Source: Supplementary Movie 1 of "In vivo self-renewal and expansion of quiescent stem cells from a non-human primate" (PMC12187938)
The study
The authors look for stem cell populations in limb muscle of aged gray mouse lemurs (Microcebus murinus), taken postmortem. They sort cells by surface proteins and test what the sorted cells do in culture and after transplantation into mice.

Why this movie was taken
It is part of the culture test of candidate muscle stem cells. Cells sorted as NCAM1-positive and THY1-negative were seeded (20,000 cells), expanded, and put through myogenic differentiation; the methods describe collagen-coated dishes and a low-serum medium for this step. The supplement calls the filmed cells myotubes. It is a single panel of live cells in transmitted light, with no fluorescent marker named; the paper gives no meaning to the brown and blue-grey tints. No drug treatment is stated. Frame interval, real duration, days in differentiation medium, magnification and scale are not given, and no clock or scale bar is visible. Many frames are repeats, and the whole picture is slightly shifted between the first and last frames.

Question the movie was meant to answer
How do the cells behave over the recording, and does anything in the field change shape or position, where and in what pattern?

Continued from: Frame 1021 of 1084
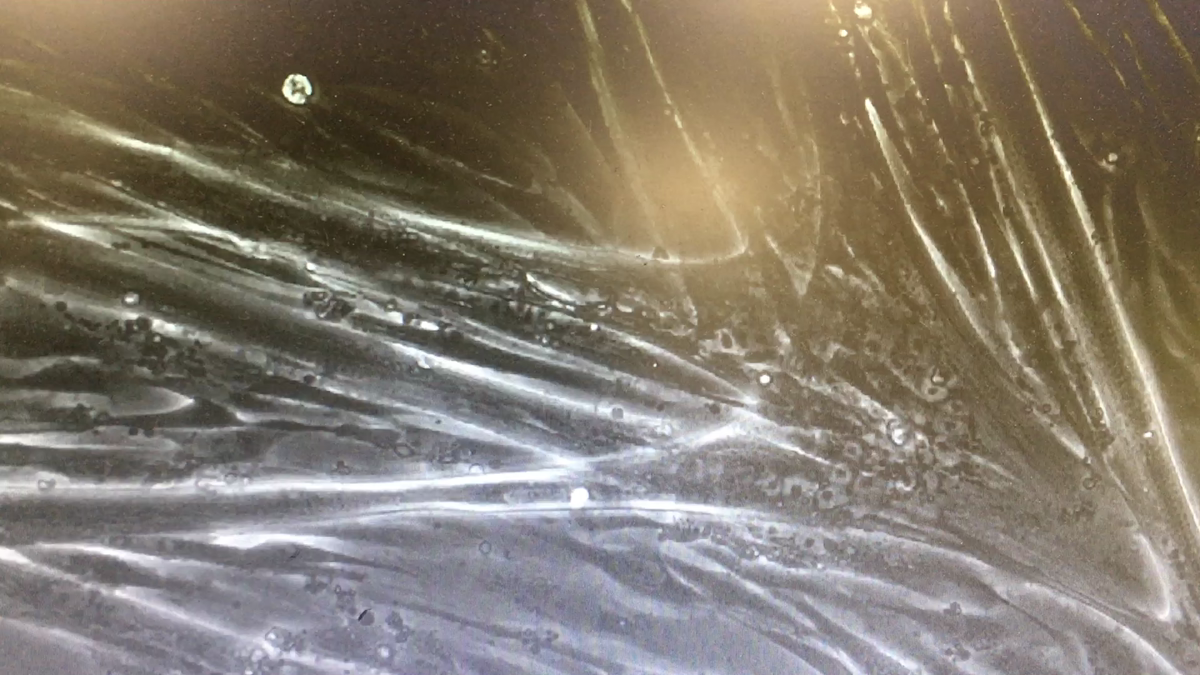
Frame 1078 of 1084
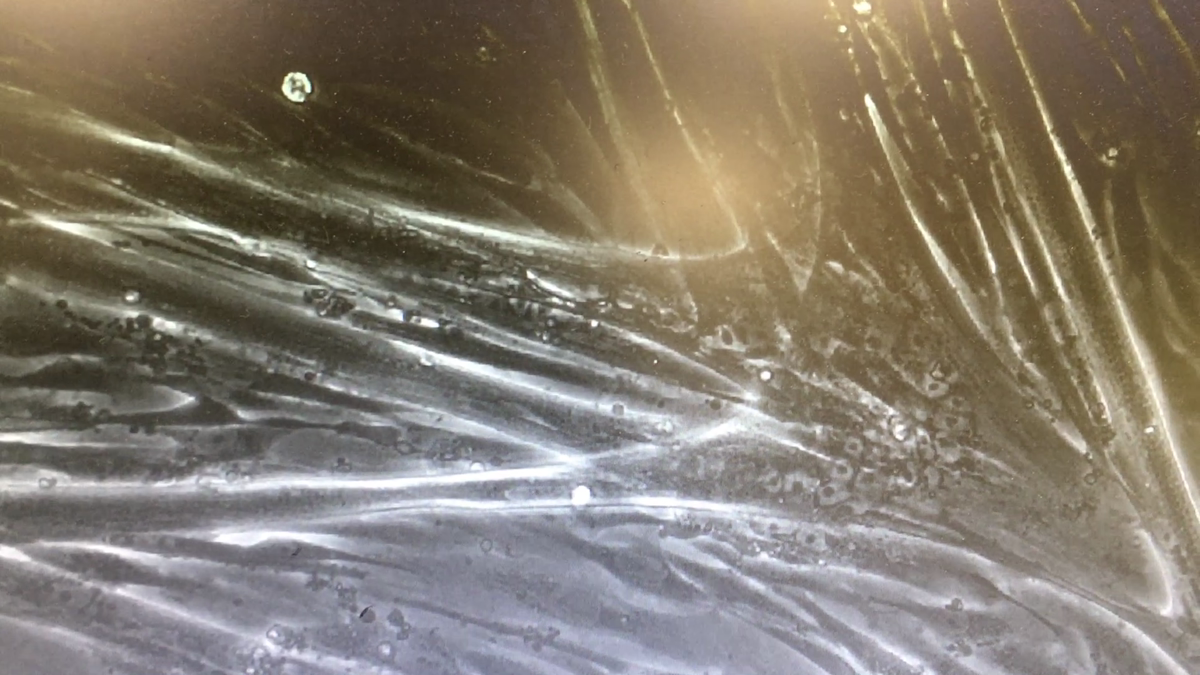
The coupled myotubes stay relaxed from frame 1021 through 1078, with no tube visibly shortening. The junction keeps its shape, the arm toward the granular region stays straight, and the debris on the left-hand bundle keeps its spacing. The whole field, including the isolated round body and the far right-hand bundle, shifts upward from about frame 1069, so this is movement of the preparation or camera and not a pull.

Near the end of the recording, the network has almost the same geometry as before its pulls, so its attachments have probably survived repeated loading. Across the movie, one connected group shortened abruptly along a consistent axis and recovered each time, at uneven intervals, while the far right-hand bundle showed no contraction of its own. That pattern supports working contractile machinery in at least some of these myotubes, probably driven by intermittent spontaneous excitation and calcium release, though neither is measured and the real rate is unknown.

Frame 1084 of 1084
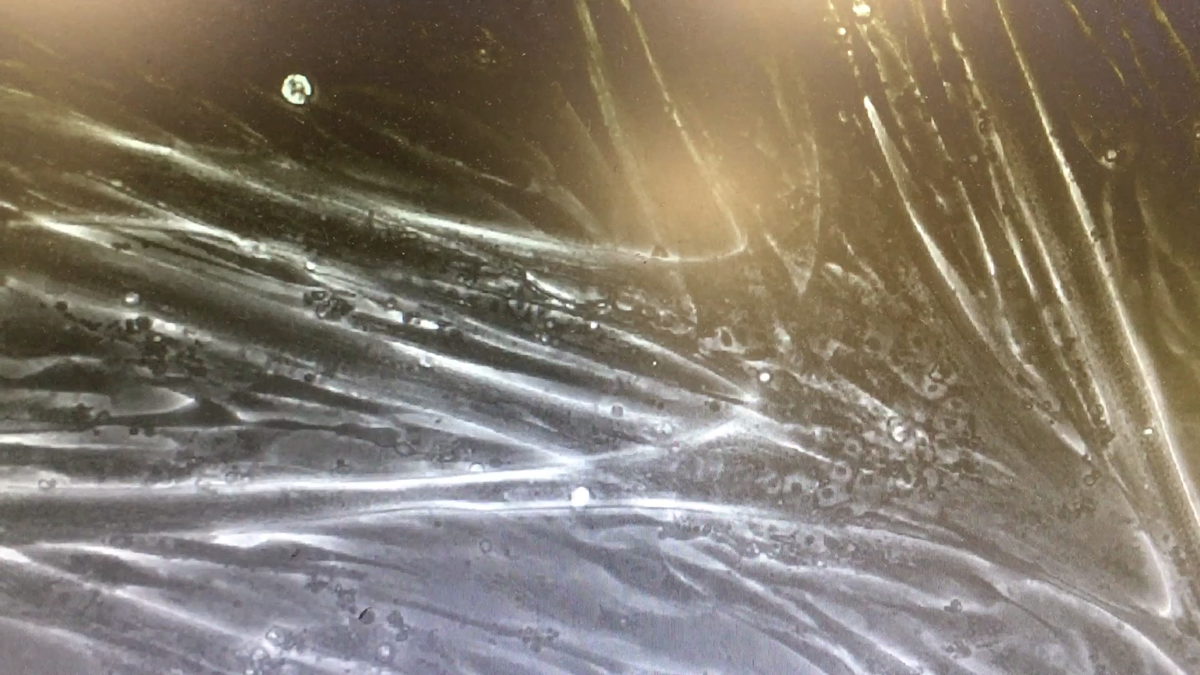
The coupled myotubes end the recording relaxed. From frame 1078 to 1084 the arm toward the granular region stays straight and the debris on the left-hand bundle keeps its spacing. The whole field jumps up and comes back down within these frames, the isolated round body moving with the junction's refractile body, so the preparation or camera moved and no tube has shortened.

Active force is therefore probably low, with little cytosolic calcium engaging the filaments. The group has now been quiet since about frame 790, as long as its earlier rest from about frame 483 to 763 or slightly longer. It fired after that earlier rest, so ending quietly doesn't mean that activity has stopped, although only one pull has come since about frame 480 and firing has clearly become rarer.

The far right-hand bundle is also still. Its lack of visible contraction throughout could reflect less mature contractile machinery, no trigger during filming, or firm attachments that prevent shortening; this movie can't tell these apart.

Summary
NCAM1-positive, THY1-negative cells from aged lemur muscle have formed long myotubes, and one connected group contracts repeatedly. In skeletal muscle, depolarisation releases calcium from the sarcoplasmic reticulum and actomyosin shortens the cell. Here only the mechanical result is visible. The upper tubes of the left-hand bundle and the limb through the central junction both straighten inward, the granular region is drawn toward them, and all then recover. The tubes between these two limbs stay still.

The group twitches eleven times, starting near frames 35, 65, 127, 199, 225, 241, 261, 376, 405, 465 and 765. The excursions are nearly equal, displacing the junction's refractile body by a little over a third of its width. Those at 225, 241 and 261 follow so closely that relaxation is incomplete between them. Ten of the eleven come before frame 480. The longest rests run from about frame 483 to 763 and from about 790 to the end, with the group relaxed.

The network mostly recovers its geometry, so attachments probably hold. The refractile body creeps gradually toward the granular region over the second half, beyond field drift and more than the junction beside it, so it is probably loosely held debris.

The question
The movie answers this largely. Some myotubes clearly change shape and position in abrupt, reversible pulls. Frames 35–55, 65–85, 225–283 and 765–797 show this best, with the isolated round body and the still middle tubes as references. The pattern is local, repeated along one axis, nearly constant in size and irregular in timing by frame number, which strongly suggests spontaneous twitching.

The far right-hand bundle shows no contraction of its own: its landmarks move less than a tenth as far as the junction's refractile body during pulls. Real rate, force, calcium and voltage remain unknown.

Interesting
First, the upper tubes, junction and granular region usually move together, with no consistent leader. Both limbs tighten even as their granular end comes closer, so both probably shorten actively. In rat myotube cultures, neighbouring tubes can fire nearly synchronous bursts, perhaps through incomplete fusion (PMC5095645). I am fairly confident of the simultaneity at this frame rate, less so of active shortening in both limbs. Fast calcium imaging would locate the initiating tube, and dye transfer would separate a shared syncytium from mechanical coupling.

Second, the same twitch appears singly and in a close run (frames 199–283). In rat muscle units, a train of pulses sums twitch-like responses into an unfused tetanus (PMC5021327). Here the peaks rise only slightly above a lone twitch. I am confident of the separate peaks, but not of what limits them. Voltage and calcium recording, with tetrodotoxin to block sodium channels, would test the firing; force measurement on a compliant substrate would test the anchorage.

Third, activity stayed confined to one group and became rarer, while the right-hand bundle was quiet. Uneven maturation, missing excitation or stiffer anchorage could explain the first, and fewer spontaneous depolarisations or changing conditions in the dish the second. I am fairly sure of both patterns, but not their causes. Electrical stimulation or caffeine, followed by sarcomere staining of the same tubes, would help distinguish them.

